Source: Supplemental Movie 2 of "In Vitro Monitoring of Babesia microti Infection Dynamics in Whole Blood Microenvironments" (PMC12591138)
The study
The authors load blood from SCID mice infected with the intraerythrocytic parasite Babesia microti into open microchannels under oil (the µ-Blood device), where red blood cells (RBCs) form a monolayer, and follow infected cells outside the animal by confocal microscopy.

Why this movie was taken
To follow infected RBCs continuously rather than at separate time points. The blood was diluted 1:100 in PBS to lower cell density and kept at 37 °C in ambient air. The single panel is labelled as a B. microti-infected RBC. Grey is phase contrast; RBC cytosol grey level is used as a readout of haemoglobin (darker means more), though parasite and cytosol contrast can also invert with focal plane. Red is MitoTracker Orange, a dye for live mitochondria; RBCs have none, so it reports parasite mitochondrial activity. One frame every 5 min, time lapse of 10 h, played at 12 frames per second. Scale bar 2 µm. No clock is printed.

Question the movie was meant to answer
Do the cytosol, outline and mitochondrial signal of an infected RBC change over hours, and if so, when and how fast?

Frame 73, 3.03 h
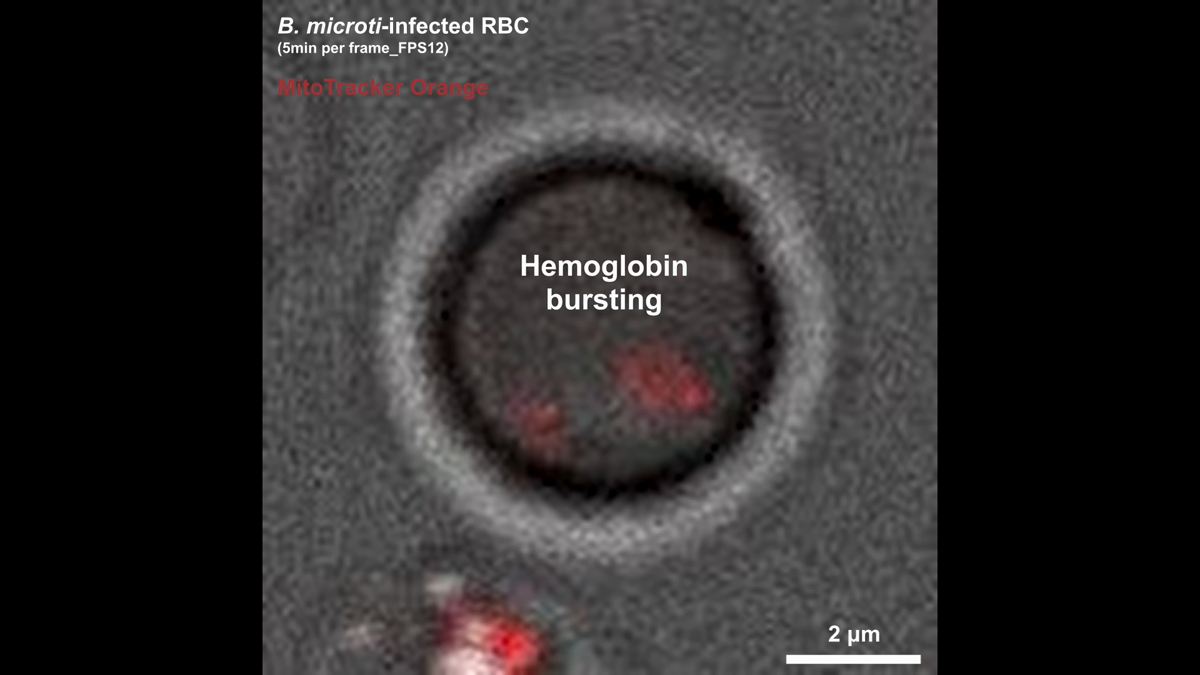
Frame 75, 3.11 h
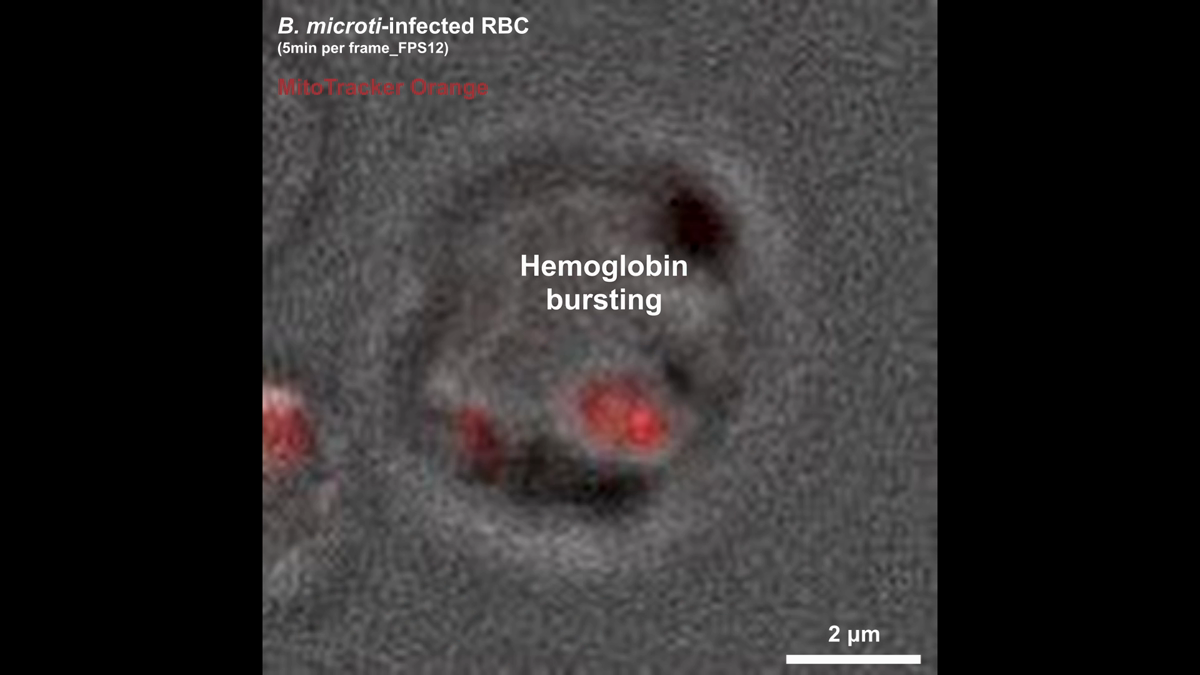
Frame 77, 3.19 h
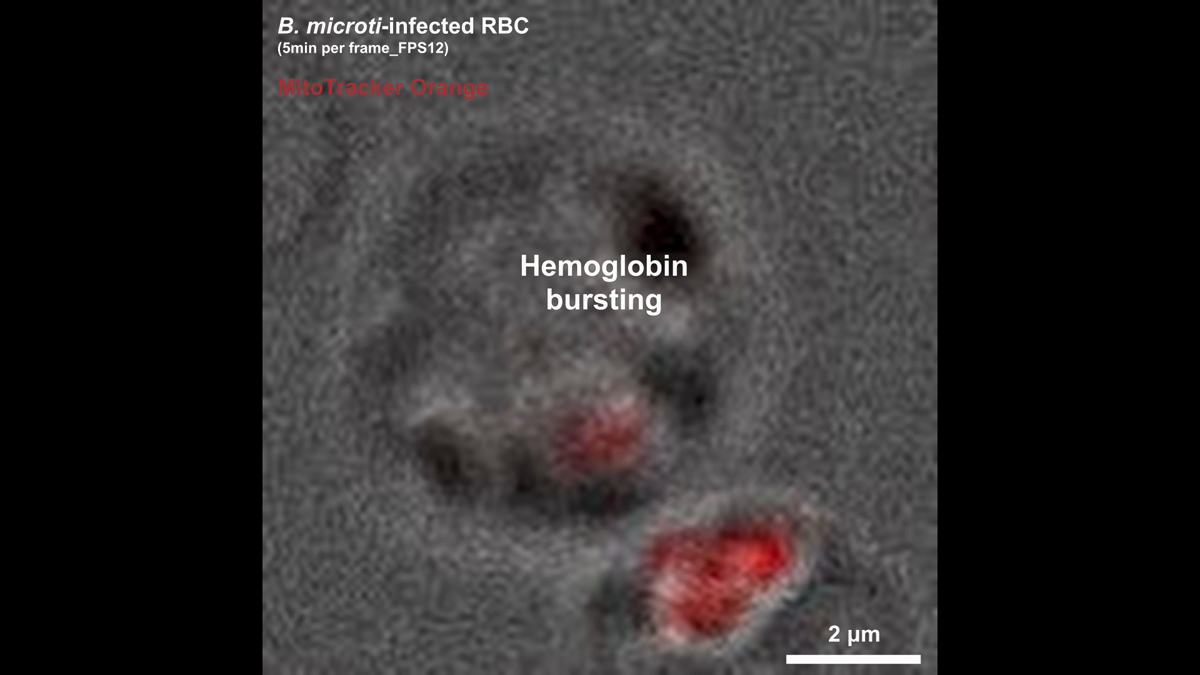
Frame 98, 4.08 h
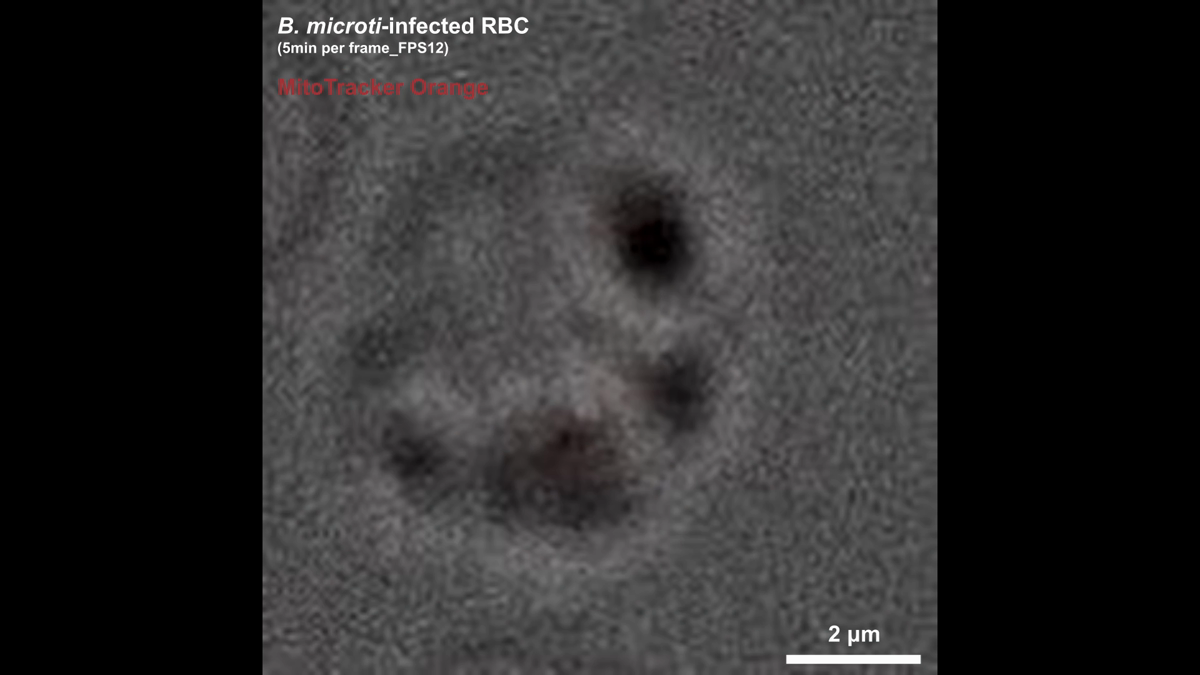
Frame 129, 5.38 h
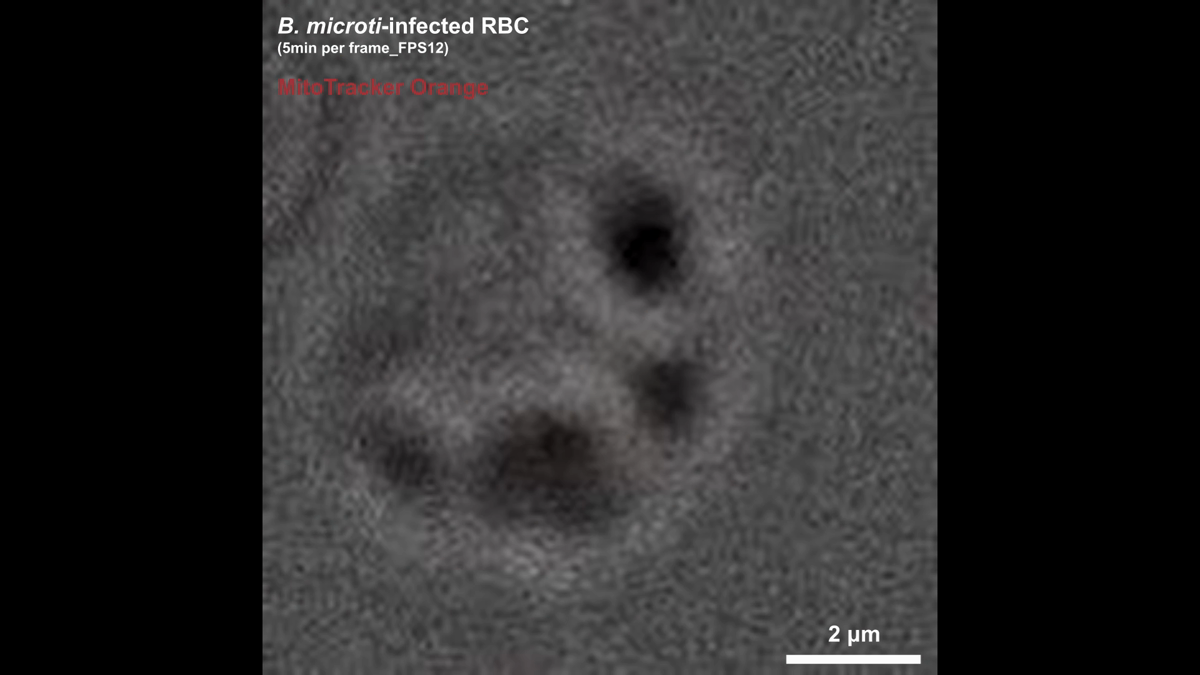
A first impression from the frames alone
Host loses its contrast in one 5-minute step, yet its parasite-like bodies stay in place for about 7 h. Seen: between 3.03 and 3.11 h the dark cytosol, dark rim and halo collapse together, with no obvious swelling beforehand. Four dark bodies, plus a faint fifth patch, then keep their spacing to 10 h. Established: haemoglobin loss removes RBC phase contrast, and free micrometre-sized bodies would diffuse away between frames. Inference: haemoglobin release and parasite exit were uncoupled here. The breach may have been too small for a parasite, or the skeleton or floor adhesion held the bodies. This would be a non-productive rupture, unlike the usual picture of exit with or before host lysis.

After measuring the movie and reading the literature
Burst red cell keeps its dark bodies
In the one infected red cell filmed, haemoglobin contrast vanished in a single 5-minute step, yet four dark bodies, possibly parasites, stayed nearly fixed in the empty shell for seven hours while mitochondrial dye signal faded over about an hour.

What cannot be shown comes first. This is one cell, with no DNA stain, membrane label, later z-stack or unscanned control. Whether the dark bodies are parasites, and why the cell failed, are untested. The available identity test failed: mitochondrial dye at the four bodies just after the step was not significantly above random positions in the ghost (0.07 to 0.44).

The observation itself stands. Each image is shown twice, giving 120 time points. Between 3.00 and 3.08 h the cytosol rises from 73% to 97% of background and then to 100% or more, and whole-cell contrast nearly halves (1.45 to 0.77). Refocusing is a serious rival in this system, because Fig 2 shows contrast flipping with depth. In the 26-slice Movie 1, cytosol contrast does cross background, but whole-cell contrast never falls below 1.33. Haemoglobin loss fits better, although a small focal shift is not excluded.

Four of four tracked bodies then remained to 10 h, with jitter of 0.02-0.05 um. Spacing was not perfectly rigid: one distance shortened by 0.5 um, the set crept, and bodies rearranged in the first 15 min. The images are live, and a passing object moved several micrometres per interval.

The simplest reading is haemolysis without visible exit, with bodies stuck to the shell or floor. A breach too small for parasites would not suffice, since loose bodies would still wander (inference). Calling it uncoupled egress goes further than the evidence, because egress may never have begun. Total dye signal was 126, dipped to 93 in the last intact image, rose to 141, then fell to 62, 30 by 3.33 h and zero by 4.33 h. The dip and rise are unexplained and may be optical; the later fall occurred while a neighbouring body stayed equally sharp.

Low calcium may contribute: blood was drawn into citrate and diluted in PBS, and B. divergens parasites in lysed cells without calcium do not move. That paper, PMC12872469, is the nearest known result and already separates host permeabilisation from escape. For B. microti this is inference.

The source paper plots the step in 10 of 10 cells and shows parasites inside 2 of 2 illustrated cells afterwards. It does not, in what I could read, track bodies for hours or follow the dye beyond one 5-minute interval. What is left as new is a single example, plus a caution that mitochondrial activity just after haemoglobin loss may not last.

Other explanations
1. Focus change with haemoglobin intact: ~5%. For: cytosol contrast can cross 1.0 with focus and bodies flip polarity. Against: whole-cell spread nearly halves, unlike any of 26 slices; the change is one-step and stable; same step in 10 of 10 plotted cells. A small focal shift accompanying lysis is not excluded. Caveat: Movie 1 is a packed monolayer with different display.
2. Dark bodies are residual haemoglobin, vesicles or folded membrane: ~30% for A and C, ~50% for B and D. For: the co-location test failed.
3. Within haemolysis, stalled parasite egress: ~30%. For: pore-forming proteins proposed by the paper. Against: no exit seen in 7 h.
4. Within haemolysis, non-egress lysis (osmotic, parasite damage, light/dye): ~45%. For: round cell in PBS. Against: no swelling; dilution slowed loss in the paper.
5. Contact with the MitoTracker-bright passer-by (Fig 2h lists granulocytes and merozoites in this blood): ~7%. For: detected only at frames 69, 73, 75, 77, 79. Against: one coincidence; untestable.
6. MitoTracker loss by bleaching or defocus: ~12%. Against: pre-step total was steady at 126-137 over frames 49-71 and B's sharpness stayed constant after the step. For: the unexplained dip to 93 at frame 73 and rise to 141 at 75 show that focus or scaling can move this signal.

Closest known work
Nearest: PMC12872469 (opened by passages), B. divergens: permeabilisation is separable from escape; cytochalasin D parasites permeabilise but stay; without calcium, parasites in saponin-lysed cells are nonmotile; the permeabilised cell stays intact. Differs: other species, induced, no spontaneous hours-long case.
PMC12591138 (source, opened): same step and persisting shell; lacks body tracking and later MitoTracker decay.
PMC6148197 (opened by passages): B. divergens egress in 265 cells, some merozoites retained in or trapped at the host. Differs: examples read show at least one leaving.
PMC5612957 (opened by passages): heparin traps P. falciparum merozoites in infected cells. Differs: Plasmodium, drug-blocked.
PMC8379152 (abstract only): PKG inhibitors prevent B. bovis egress.
Left as new: one spontaneous B. microti example with bodies held for 7 h and a signal that fades over about an hour.

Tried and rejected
Frozen ending: rejected. Gradual leak before the step: cytosol instead darkened from 82% to about 70%. Swelling: none. Red-to-dark-body matching: visual proximity of A and C did not survive the random-position test, so my earlier support from it is withdrawn. Ghost diameter: ring fits latched onto internal features, none claimed. The 37-min half-time for focus C is dropped because foci C and D merged in the window. Sharpness of body A is unusable until frame 97 because the caption overlaps it.

